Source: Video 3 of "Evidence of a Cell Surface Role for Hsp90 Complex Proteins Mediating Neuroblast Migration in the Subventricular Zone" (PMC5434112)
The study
The authors culture small explants of the anterior subventricular zone (SVZ) from postnatal (P0-P7) Swiss mice in diluted Matrigel. Neuroblasts leave these explants in chains. The authors test whether antibodies or inhibitors against Hsp90, Hsp70 and the co-chaperone HOP/STI1 affect this migration.

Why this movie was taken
It is one of the inhibitor movies. From the order in the text it is most likely geldanamycin (100 nM, an Hsp90 inhibitor), but the file has no caption, and the Hsp70 inhibitor VER155008 (10 nM) cannot be excluded. It is transmitted-light time-lapse of unlabelled, wild-type cells, in a single panel, filmed from 1 day in vitro at 37°C and 5% CO2. The dark mass is the explant. The paper lists "before" and "treatment" recordings; this file may join the two, but any switch point is not known. For geldanamycin the stated interval is 1.5 min per frame over 3 h. There is no printed clock or scale bar.

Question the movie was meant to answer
How do neuroblasts and their chains behave around the explant, and does this differ when the inhibitor is present?

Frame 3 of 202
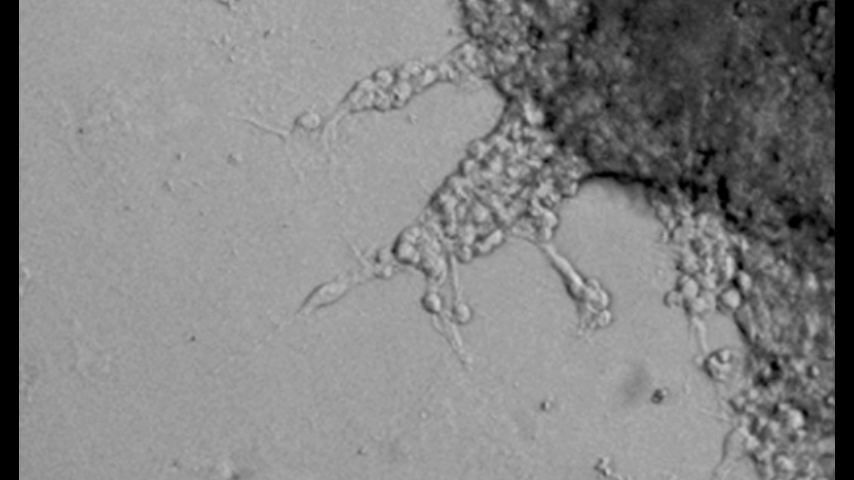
Neuroblasts from the postnatal SVZ are leaving the explant as chains, the collective mode that normally carries them along the rostral migratory stream to the olfactory bulb. From other work, each cell extends a leading process tipped by a growth cone, grips its neighbours or the matrix, then uses actomyosin and microtubule forces to pull its nucleus and soma forward in steps. Neighbours serve as the substrate, so a chain depends on adhesion that is firm yet continually remade. Hsp90 stabilises kinases that regulate adhesion and the cytoskeleton, such as Src, Akt and FAK, and some Hsp90 also acts outside cells. The inhibitor, probably geldanamycin, asks whether this chaperone activity sustains movement; being cell-permeant, it could not separate the two pools.

Outgrowth is already established here. A narrow chain and a broad, densely packed wedge remain continuous with the explant, and the wedge splits into smaller streams at its far end. Leading cells look polarised: a spindle-shaped one at the wedge's tip points a long, thin process outward, and the narrow chain's front cell has a similar process. Other cells are round, including a large, lumpy body beside the explant that may be a cell cluster or a dying cell. One frame cannot show speed, direction or whether inhibitor is present.

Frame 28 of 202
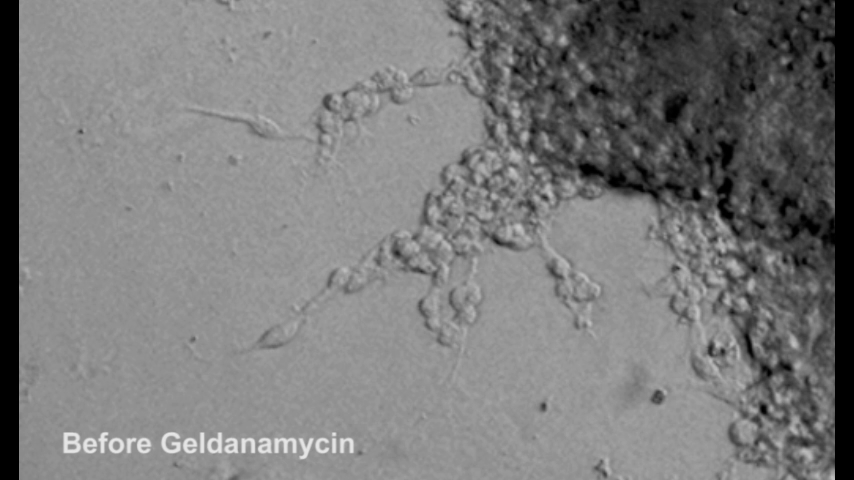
The label identifies this interval as the baseline before geldanamycin, which settles the inhibitor's identity, so the movement here does not depend on the drug. The narrow chain's front cell shows the migration cycle most clearly. It starts as a round soma behind a thin, forked process it has already laid; the soma then flows into that process over about five frames, becomes a spindle, and leaves one branch of the fork as a fine trailing thread. Its outward branch lengthens afterwards. From other work, actomyosin and microtubule forces drive this soma translocation. The rest of the chain bunches and bends, so contact with the leader loosens without collapse.

The wedge's front cell also moves outward by more than its own length, stretching the link behind it into a thin strand along which followers are now spaced. Traction at the front probably exceeds cell-cell adhesion there.

Progress is uneven. In the side stream nearest the explant, cells shift along the connecting stalk, yet its terminal cluster gains no ground, perhaps because it lacks a persistent leading process. This variability is the reference for judging any drug effect.

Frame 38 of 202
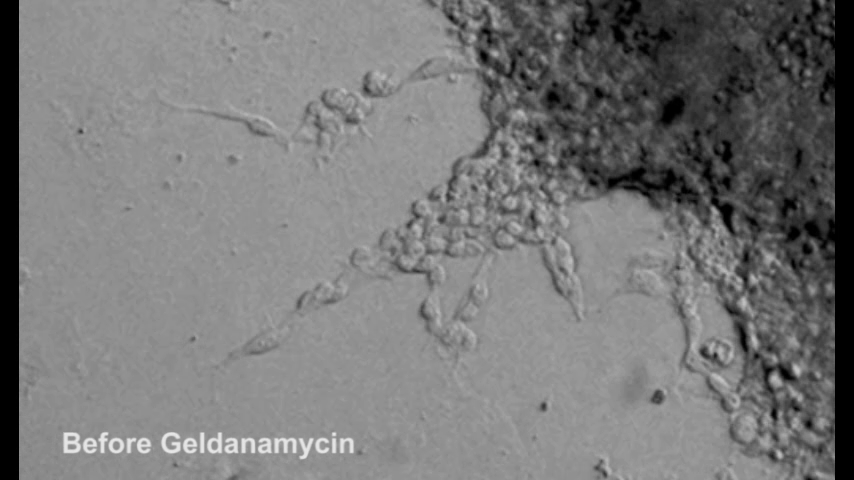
Still before drug, the neuroblasts show that probing and soma movement are separable steps. The narrow chain's front cell lengthens its leading process outward while its soma stays almost in place. This fits the stepwise cycle, with the growth cone probably gaining new grip before the nucleus is pulled forward. Behind it, the chain breaks its continuous bunch into clumps, and a neuroblast at the explant border is drawn into a long spindle, so contacts are stretched and remade rather than simply lost.

The wedge's front cell and its followers advance modestly together. In the side stream nearest the explant, the round cluster resolves into elongated cells in single file, yet its tip draws back slightly. Polarising is therefore not enough for net advance, which weakens my earlier suggestion about a missing leading process.

A broad, thin cell also spreads from the neighbouring outgrowth into the gap. Its fan shape suggests a glial cell or a flattened neuroblast, which cannot be settled without markers.

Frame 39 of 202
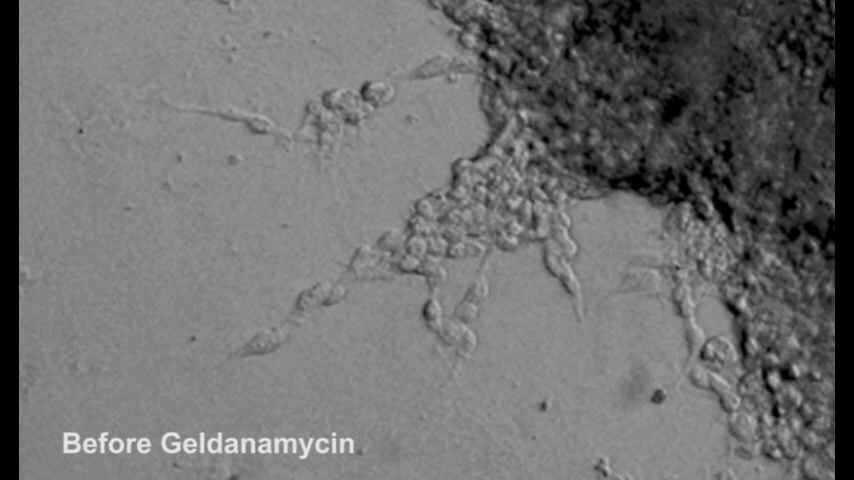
The neuroblasts make no clear net advance over this single, still pre-drug step. The front cells of both main chains keep their somata and leading processes almost in place, and the side stream bordering the gap keeps its tip. This is expected if soma movement comes in steps separated by pauses. In living slices, rostral migratory stream neuroblasts spend only about half their time in the moving phase (PMC7556871), though one interval is too short to show a true pause.

Cells inside the wedge and along the explant border do shift against one another, and an elongated profile stands out at the wedge's root. The illumination drops slightly here, but the amount of rearrangement is the same as in neighbouring steps, so this is the ordinary, continual sliding of packed neuroblasts rather than a sudden reshuffling. The interior of the outgrowth is therefore restless even while its fronts stand still. The fan-shaped cell persists without clear further spreading, its identity still open.

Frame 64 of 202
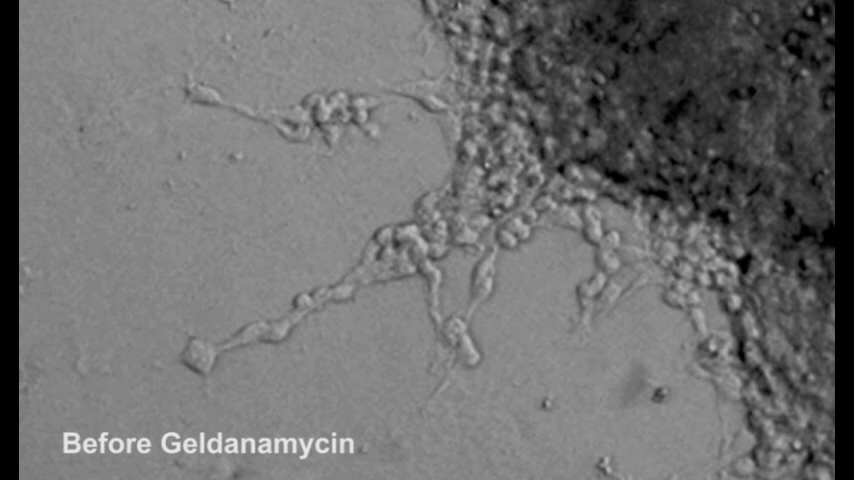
Still before drug, the neuroblasts complete steps they had only prepared earlier. The narrow chain's front cell, after a pause to about mid-interval, moves its soma outward behind its swung leading process, leaving a long trailing link. This repeats the extend-then-translocate cycle. At the other end of this chain, the two spindle-shaped cells that join its clump to the explant come apart from it, so that only fine processes connect them; a chain can thus lose its root as well as its leader.

The wedge's leader advances first, then nearly stalls and broadens from a spindle into a blunt shape, perhaps while reorienting. Followers keep coming and fill the once thin strand, so chain growth does not depend on continuous leader movement.

In the gap, the fan-shaped cell crosses from the neighbouring outgrowth and its spread front reaches the tip of the bordering stream by mid-interval. It then contracts into a compact cell lying against that tip, while thin crossing processes still tie it to its side of origin. The meeting therefore comes from the crossing cell, the stream's tip gaining little. A cell that spreads, travels and compacts looks more like a migrating neuroblast than a stably flattened glial cell, though only markers could decide. The wedge also loosens at its root, though a focus change near mid-interval contributes.

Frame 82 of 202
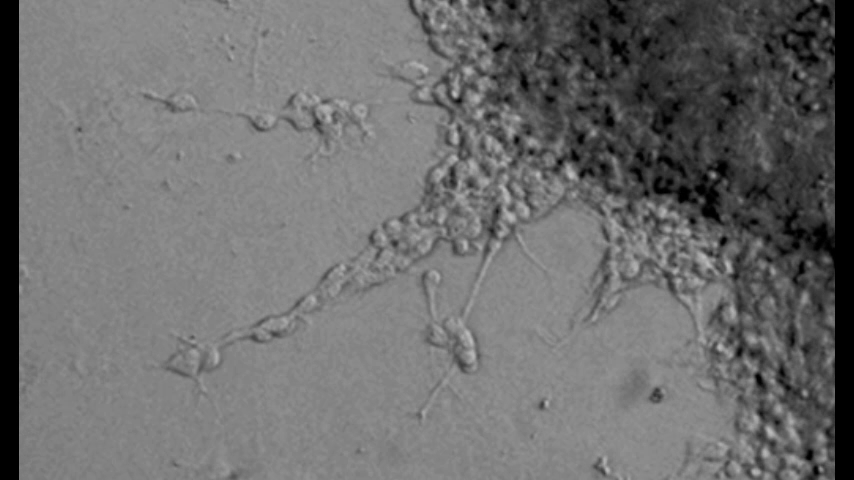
The neuroblasts remodel their streams by joining in one place and thinning contacts in another. The stream bordering the gap folds onto the neighbouring outgrowth, and the thin bridges become a shared packed mass with several processes. This supports adhesive exchange between streams, with cell-cell adhesion probably pulling them together.

In the forked side stream, the spindle cell on one arm slides into the terminal cluster, leaving a slender link. The other arm parts from the wedge, ending in a rounded knob still tethered to the cluster. The wedge's leader hardly moves but puts out several short processes, fitting a probing, reorienting cell, while a follower catches up and touches it.

In the narrow chain, the leader advances again and a second cell leaves the clump along the link, so followers use it as a path. Behind them, the cells that once rooted the clump draw back to the explant border, leaving the clump tied to it by threads at most. The chain thus keeps moving at its front with almost no cellular supply from behind. A new process also grows from the wedge into the gap.

The pre-drug label stays to the end of this recording, so all of this remodelling is baseline behaviour.

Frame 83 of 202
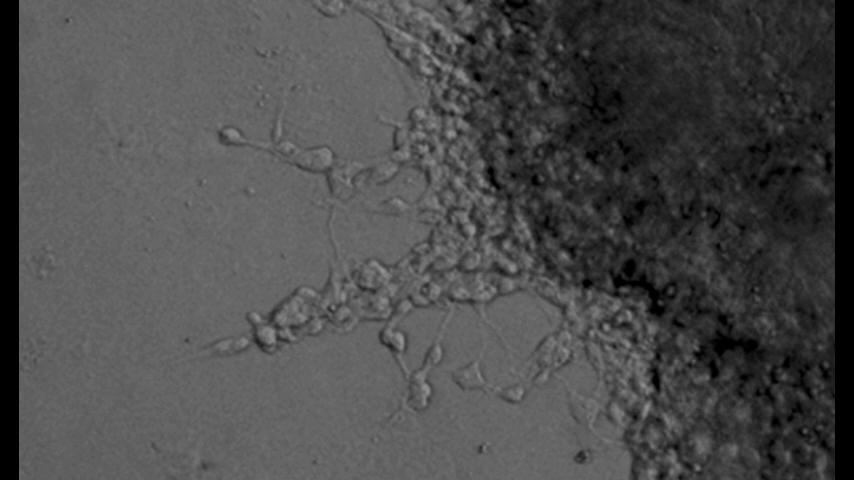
The neuroblasts cannot have made this much rearrangement in one step. This is the join to the treatment recording, after a gap of unknown length, and the view is now turned by about 9 degrees and magnified about 12% less. Fixed specks on the substrate still line up, so this is the same place and chain lengths can be compared against them.

On that common ground, the change is uneven. The wedge's foremost soma lies about three rounded-cell widths nearer the explant than the former blunt leader, and its thin strand has become a shorter, thicker, clumped stream; a spindle-shaped front cell still reaches a long process to about where that leader had been. The narrow chain's front cell is back by only about one cell width, and the forked stream's cluster is almost where it was. Cells probably drew together or were pulled back by chain tension in the wedge. Disturbance during medium change could do this, as could early Hsp90 inhibition, so it is not yet a drug effect.

The neuroblasts remain polarised and connected. A fine process now links the narrow chain to the wedge, the narrow chain is rooted in the explant again, and angular cells occupy the gap. The machinery for extension and adhesion is not grossly lost, and any slowing should be measured from here.

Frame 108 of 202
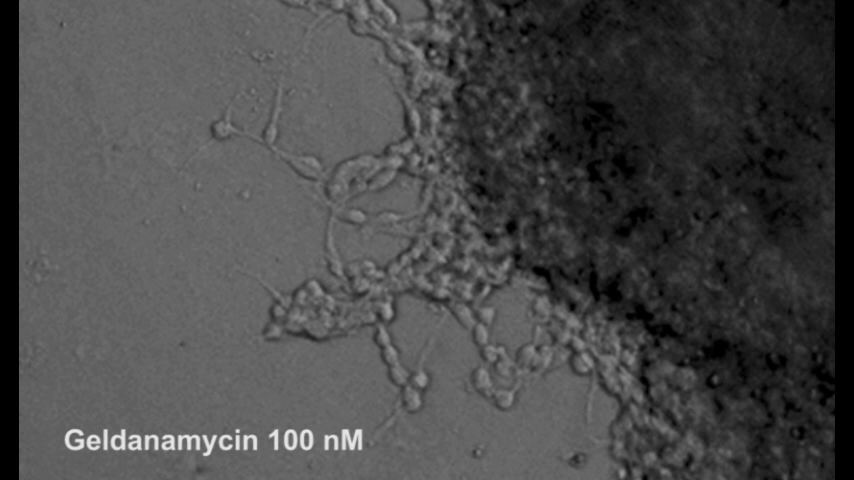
With geldanamycin now labelled, confirming the join, the neuroblasts keep moving but stop extending the chains outward. The wedge's leader shortens its long process and is drawn back into the clump early in the interval, leaving a blunt front where a new thin process later points outward at a different angle. Grip at the front has probably weakened relative to cohesion behind it, though leaders also stalled and reoriented before drug.

The narrow chain's leader stays rounded and nearly in place, putting out fine processes, while the cell behind it becomes a spindle along a side process. Other cells file from the wedge into the gap, replacing fine processes with beaded strands, and the chain's base opens into a loop. Soma movement and contact remodelling therefore persist.

If the stated 1.5 min interval applies, this is about 37 minutes. Loss of Hsp90 client kinases often takes hours, so early signalling effects or handling stress could equally explain the stalled fronts.

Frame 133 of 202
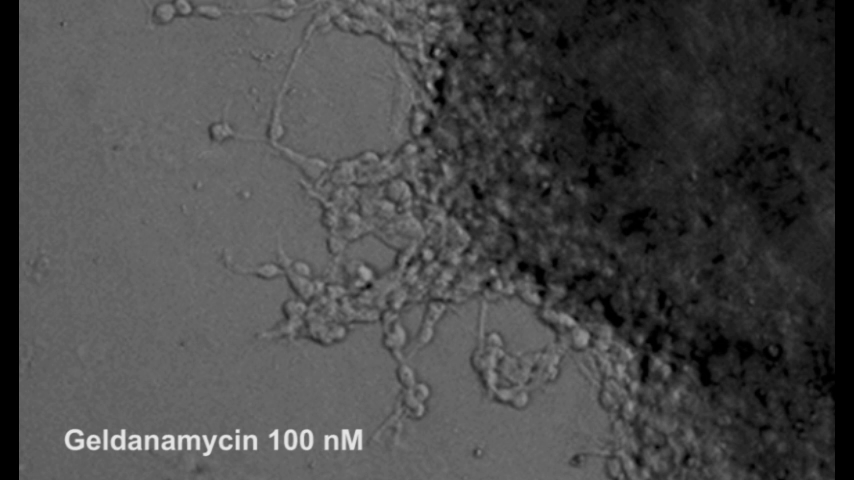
With geldanamycin present, the neuroblasts keep moving, but most of this movement fills in existing outgrowth rather than lengthening the two main chains. Cells collect around the loop and arch between the narrow chain's base and the wedge, turning much of that network into a packed mass by mid-interval. Cell-cell cohesion probably persists, with continued exit from the explant adding cells.

The narrow chain's leader stays in place with a rounded, irregular soma and short processes. Its link to the chain disappears and is then remade as a firm strand by mid-interval, thinning again at the end, so this cell can still re-establish contact although it does not advance. The cell behind it hardly moves, while its side process thickens into a bridge to the upper outgrowth. At the wedge, a spindle-shaped neuroblast moves out along the direction of a thin process laid first, so extension followed by soma translocation still works. The side stream bordering the explant gathers into a cluster, leaving a thread for a stalk.

A separate upper chain also enters the field and edges outward, so my earlier statement that chains stop extending was too broad: any impairment is uneven.

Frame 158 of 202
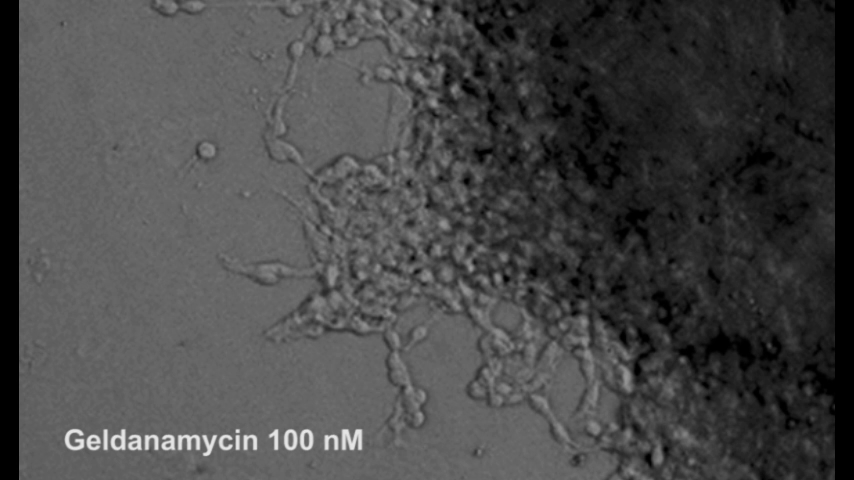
Under geldanamycin, neuroblasts still leave the explant and travel along one another, while several established fronts remain stalled. The narrow chain's leader loses its link to the cells behind early in the interval and ends as an isolated sphere with one short process, having barely moved. Failed adhesion or declining health could explain this. Behind it, somata occupy the bridge to the upper outgrowth, so a process first laid as a thin contact has probably become a migratory track.

The wedge closes its internal gaps into a packed sheet, probably through continued supply from the explant and strong cohesion, though focus also alters the texture. Its spindle-shaped cell stays polarised but gains no net ground, and the forked side stream's terminal cluster hardly advances.

Along the lower explant border, by contrast, neuroblasts send out long processes from the first third of the interval, and cells repopulate the tethered cluster's stalk. One of these processes reaches the tethered cluster at about mid-interval and becomes a taut bridge. Two somata then leave the cluster and slide along it towards the border. New process extension and soma movement therefore persist nearly two hours into this recording, if the stated interval applies, but here they join streams rather than push a front into free matrix, so any inhibition is partial.

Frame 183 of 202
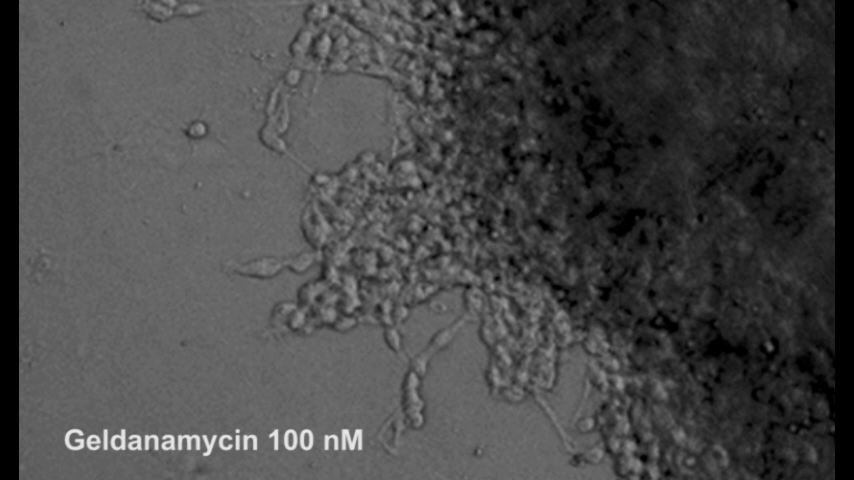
Under geldanamycin, neuroblasts still probe, move and remake contacts, but most gains thicken existing streams rather than extend them. The isolated former leader becomes angular, drifts back towards the bridge cells with a process pointing at them, then moves outward again and puts out several fine processes. Its protrusion and movement clearly work, so I withdraw the suggestion that it was failing; without neighbours, it probably lacks a stable direction or grip.

The forked side stream thins until only threads tie its terminal cluster to the two arms. A spindle-shaped neuroblast on the arm rooted nearer the explant then lengthens towards it, and the arms reconnect as a Y, while the cluster narrows into a file with processes at its tip. Adhesion can therefore be thinned almost to nothing and rebuilt.

The bridge between the tethered cluster and the lower border loses its traffic. The somata that had slid along it return to the cluster, leaving a taut thread, so movement on such a track is reversible. At the wedge, the outer spindle holds its place and flattens as a follower enters its stalk, while the neighbouring pointed front becomes a blunt, crowded group. Loops near the explant and in the upper outgrowth also fill, probably through continued supply plus cohesion. Impairment, if present, concerns persistent front advance more than motility itself.

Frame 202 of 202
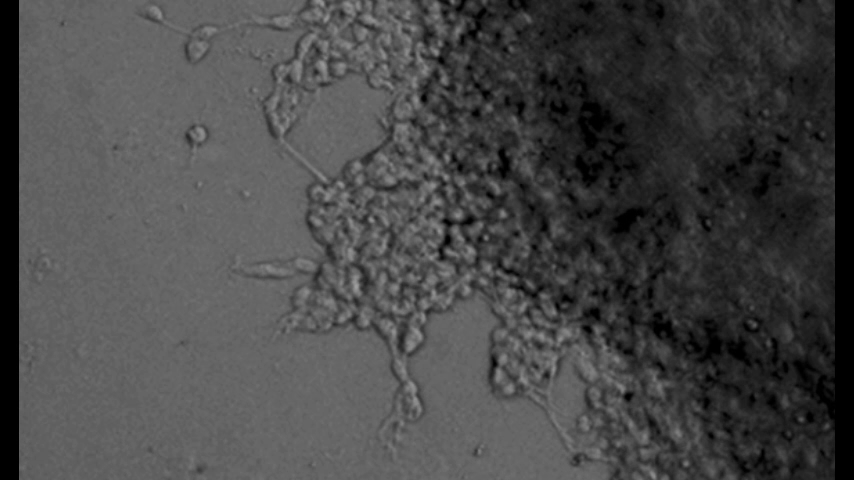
Under geldanamycin, the neuroblasts end this recording still motile and adhesive, but their movement mainly consolidates existing streams. The Y's explant-side arm shifts its root away from the border towards the wedge within the first third of the interval. The two arms stay distinct past mid-interval, then converge on a single stalk near the end. Cells of this arm gather at the wedge, and the terminal cluster shortens slightly while keeping fine processes at its tip. Cohesion and tension along the stream probably outweigh traction at its front.

The wedge's outer spindle gains no ground while its follower draws alongside it. Cells crowd the loop's explant side, and its outer link thickens. The isolated former leader loses its fine processes, keeping one short one, so its protrusions were not stabilised. In the upper chain, by contrast, the front cells separate along a thin link, so stretching and rearrangement continue.

The 120 treatment frames fit the stated three hours. Over them the narrow chain's former leader has made a net advance of about two of its own rounded-cell widths. Weaker front persistence is compatible with Hsp90 inhibition, but culture ageing, handling and the lack of a matched control remain alternatives.

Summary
SVZ neuroblasts leave the explant as chains, with cells using each other as a substrate. Leaders lay a process and then translocate the soma into it (seen directly by frame 14), while contacts are stretched and remade. Before geldanamycin (frames 3-82, about 2 h if the 1.5 min interval applies here too), leaders advance in steps. Between frames 3 and 39 the wedge stretches into a file and the narrow chain's leader draws away. By frame 64 that leader has stepped again while the wedge's leader stalls, and a spread cell has crossed the gap to dock on the bordering stream. By frame 82 those streams have fused, and the narrow chain's clump has nearly lost its root.

Frame 83 starts the treatment recording after an unknown gap, turned and about 12% less magnified. Against fixed specks, the wedge's front is about three cell widths back, the narrow chain's about one. During treatment (120 frames, about 3 h), the wedge's leader is soon drawn back. Cells then fill the network between streams (about 75 min, frame 133), while a new spindle emerges at the wedge and processes bridge the lower border. By frame 202, packed outgrowth has replaced the open chains near the explant, and most fronts have gained little.

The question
Partly answered. On a common scale, the narrow chain's leader advances about six rounded-cell widths in the 2 h before drug, but its presumed successor position, probably the same cell, only about two in the 3 h with it. The wedge's outer spindle makes no net advance from frame 136 to 202, and the forked stream's tip and the upper chain's front gain little. Cells nevertheless still protrude, translocate, exchange contacts and exit the explant, and overall frame-to-frame movement within the outgrowth shows no drop. So motility persists, while persistent front advance looks weaker.

The movie cannot assign this to Hsp90. The wedge retracted across the unseen gap, some leaders stalled before drug, and there is no vehicle recording of matching age and no washout phase, which the anti-STI1 movie of the same study has. In another cell type, geldanamycin at a 200-fold higher dose re-routes and cleaves the client ERBB2 within about 2 h (PMC5356745), so client loss within this recording is possible but untested here. One explant and a few followed cells give no population speed.

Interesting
1. Contacts between streams become routes. A side process at frame 108 is a bridge by 133 and carries somata by 140. A second process joins the lower border to the tethered cluster at about 148; two somata slide along it by 158 and return by 170. Neuroblasts may build branching networks by following laid processes, in either direction. I am confident of the sequence, less so of which cells use the first bridge. Sparse membrane and nuclear labelling would show this.

2. An isolated leader protrudes without travelling. Its link is lost and remade, then gone by frame 135; it drifts back and out again by 183 and keeps only one short process at 202. Neighbours may stabilise polarity, or the cell may be unhealthy; this is one cell, so confidence is low. Laser-severing leaders with and without drug, alongside a viability dye, would separate these.

3. Cell supply and front advance seem uncoupled: the wedge and loops fill while their fronts stall (133-202). Hsp90 loss might weaken leader traction more than cohesion, but continued exit into stalled, ageing chains could look the same. The infilling is clear; the cause is uncertain. Traction-force imaging and nuclear tracking against vehicle controls, with Src/FAK activity reporters, would test it.

